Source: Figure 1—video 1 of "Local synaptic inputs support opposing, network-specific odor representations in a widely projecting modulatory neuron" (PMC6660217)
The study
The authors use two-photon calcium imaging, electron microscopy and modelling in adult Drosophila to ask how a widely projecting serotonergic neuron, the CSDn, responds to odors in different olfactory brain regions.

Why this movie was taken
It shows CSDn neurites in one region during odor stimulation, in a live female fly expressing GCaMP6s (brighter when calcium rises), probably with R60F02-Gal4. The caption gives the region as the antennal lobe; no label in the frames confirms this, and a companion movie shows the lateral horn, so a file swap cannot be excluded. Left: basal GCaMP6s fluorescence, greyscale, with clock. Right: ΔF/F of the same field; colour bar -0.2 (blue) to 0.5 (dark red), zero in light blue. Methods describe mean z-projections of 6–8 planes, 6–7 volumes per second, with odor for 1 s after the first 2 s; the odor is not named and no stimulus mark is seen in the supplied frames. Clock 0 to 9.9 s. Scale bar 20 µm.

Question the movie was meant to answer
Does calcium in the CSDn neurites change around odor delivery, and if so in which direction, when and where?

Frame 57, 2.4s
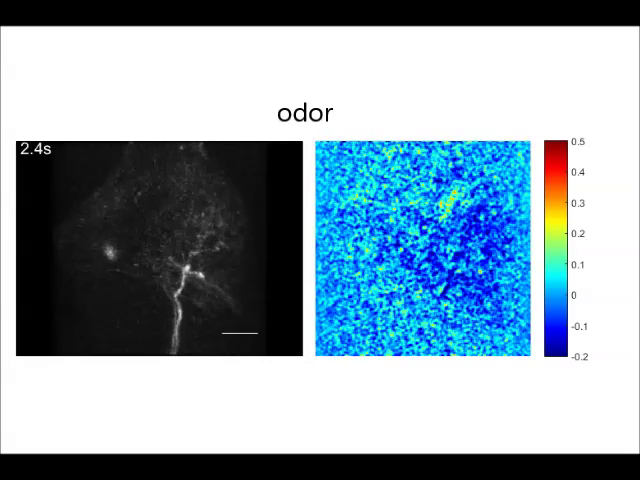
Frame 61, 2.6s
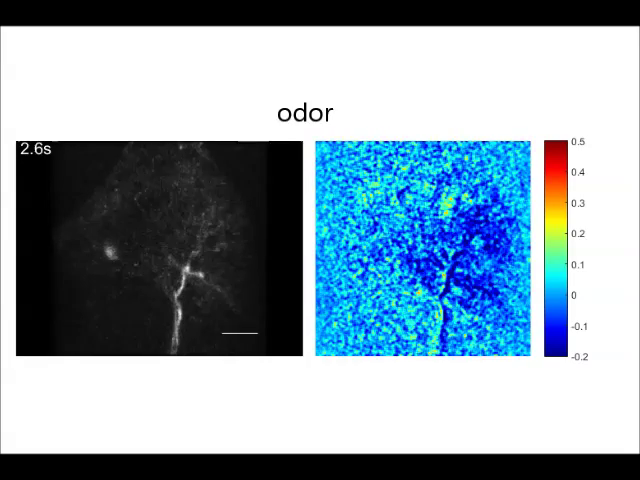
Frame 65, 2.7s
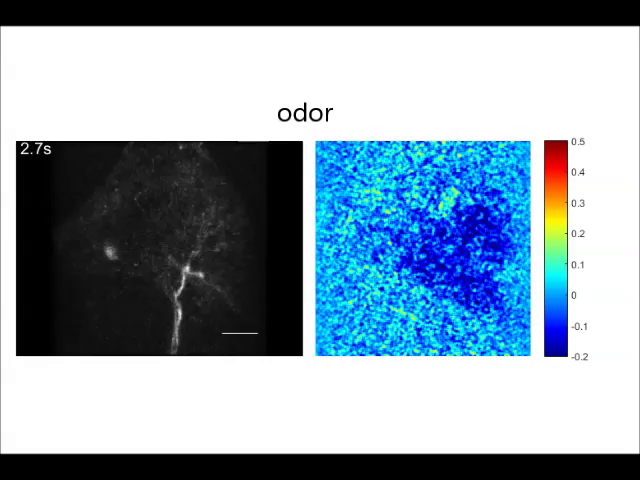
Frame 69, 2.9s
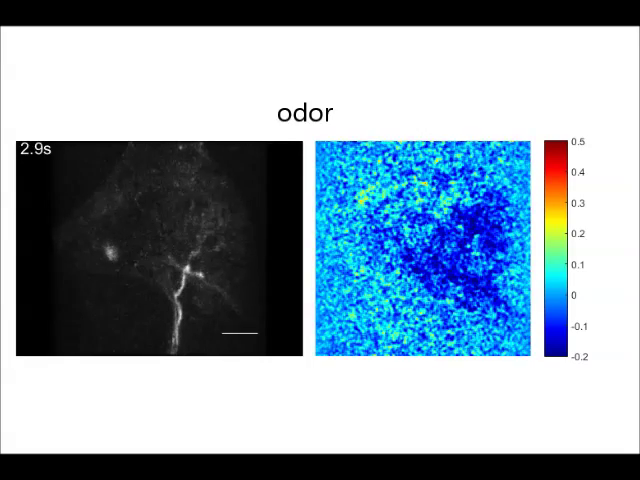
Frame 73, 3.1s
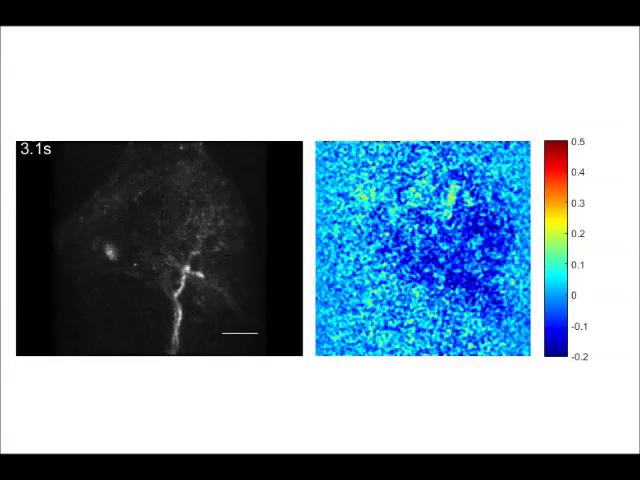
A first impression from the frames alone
Odor is followed by a broad, reversible calcium fall in a neuron that has calcium to lose. Seen: ΔF/F is unstructured until the odor label appears. It turns faintly negative by 2.2 s and forms a connected zone by 2.7 s. My earlier notes put the mean near -0.11, with return to zero by about 3.7 s. The surrounding field stays flat and the fluorescence picture dims in the same place. Established: GCaMP6s falls only if resting calcium is above its floor, and lobe circuits contain GABAergic and glutamatergic inhibition. Inference: odor suppresses a tonically active neurite arbor, which would transiently reduce serotonin release. This is the main answer of the movie, but it rests on one trial with no no-odor control.

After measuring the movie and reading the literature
Odor briefly lowers calcium in serotonin neuron branches
In one recording, a puff of odor briefly lowered calcium in the branches of a fly serotonin neuron in the first smell center, which is what the source paper already reports across ten flies.

Three tests the claim needs cannot be run on this file: an air-only trial in this fly, a calcium-insensitive marker, and a serotonin sensor. What follows about the movie rests on one trial of one fly.

Within that limit the observation is real. The movie contains 60 volumes, with the odor label on for six from 2.0 s. The dark zone is absent before the odor, grows from about 2.2 s, reaches -0.11 near 2.8 s and is near zero at 3.7 s. Regions drawn only from baseline brightness also show it: -0.118 at the branch node, -0.057 across the arbor, -0.013 in the trunk and 0.000 outside. The grey panel dims by up to 15% in the same place. Modelled lateral shifts up to 2 pixels or a 3-pixel blur change this region by 2% or less. The sharp trunk edges at frames 60-64 fit a real but small shift.

Several measurements qualify the reading. All 36 volumes from about 4 s lie above the highest pre-odor value, so this is a dip and overshoot rather than a plain return. A small upper patch rises during odor, and a bright spot at the left drifts down. Trunk sharpness drops slightly after odor in some volumes, so a small focus change is not excluded. The two panels are about one volume out of step, so latency is approximate.

The lateral horn movie, decoded the same way, rises instead, as the paper says.

The biology is already printed in the source paper. The caption says so, and Figure 1D shows a significant fall for 9 of 11 odors in ten flies, with a flat solvent control; ammonia and geosmin are the exceptions. Its supplement shows the same stronger fall at the lower right of the lobe, and Figure 2E plots the dip over time. The first reader's concern about a single uncontrolled trial therefore applies to the movie, not to the study.

The proposed cause is not tested in the movie but has support in print. The 2016 paper reports spontaneous firing at 1-2 Hz and block of odor-evoked inhibition by GABA or glutamate antagonists, measured as soma voltage. A fall in serotonin release in the lobe remains inference: the release-site sensor was imaged in the lateral horn, where it rose.

Verdict: observation confirmed; inhibition of a tonically active arbor supported; reduced release untested. Nothing in the finding is new beyond the source paper.

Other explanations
1. Motion or focus, about 0.05. For: a 0.45 px shift at volume 14, the edge pair along the trunk at frames 60-64, and a small sharpness loss after odor. Against: lateral shifts and blur predict 2% or less versus 10-15% seen; trunk -0.013, outside field 0.000. A z-shift cannot be tested from a projection without a calcium-insensitive marker.
2. Air-puff or valve effect, about 0.02. For: no control trial in the movie. Against: constant carrier flow and flat solvent result in the paper.
3. Bleaching or display scaling, below 0.01. Against: fast recovery; the grey panel falls too.
4. Swapped file, about 0.01. Against: opposite signs and morphologies matching Figs 1B and 2A.

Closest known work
PMC6660217 (opened; source and nearest): same neuron, region, sensor and sign; covers the calcium fall. PMC5030083 (opened, passages): same neuron; odors inhibit it at the soma and GABA or glutamate antagonists block this; differs in measuring voltage. PMC3630106 (search result only, not opened): CSDn arbor patterning. What is left as new: nothing in the stated finding.

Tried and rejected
Lateral motion and blur as the cause: modelled effects too small. ROI selection bias: held-out volumes and brightness-only ROIs keep the dip. Noise: no such zone in windows before odor or after recovery. Bleaching: recovery. Decoder check: the lateral horn movie gives the expected rise; its late blue area (frames 119-219) comes with visible changes in the basal image and was not counted as a repeat. Could not be run: air-only trial of this fly, calcium-insensitive marker, receptor block in neurite imaging, serotonin sensor. Four literature searches found no closer report.

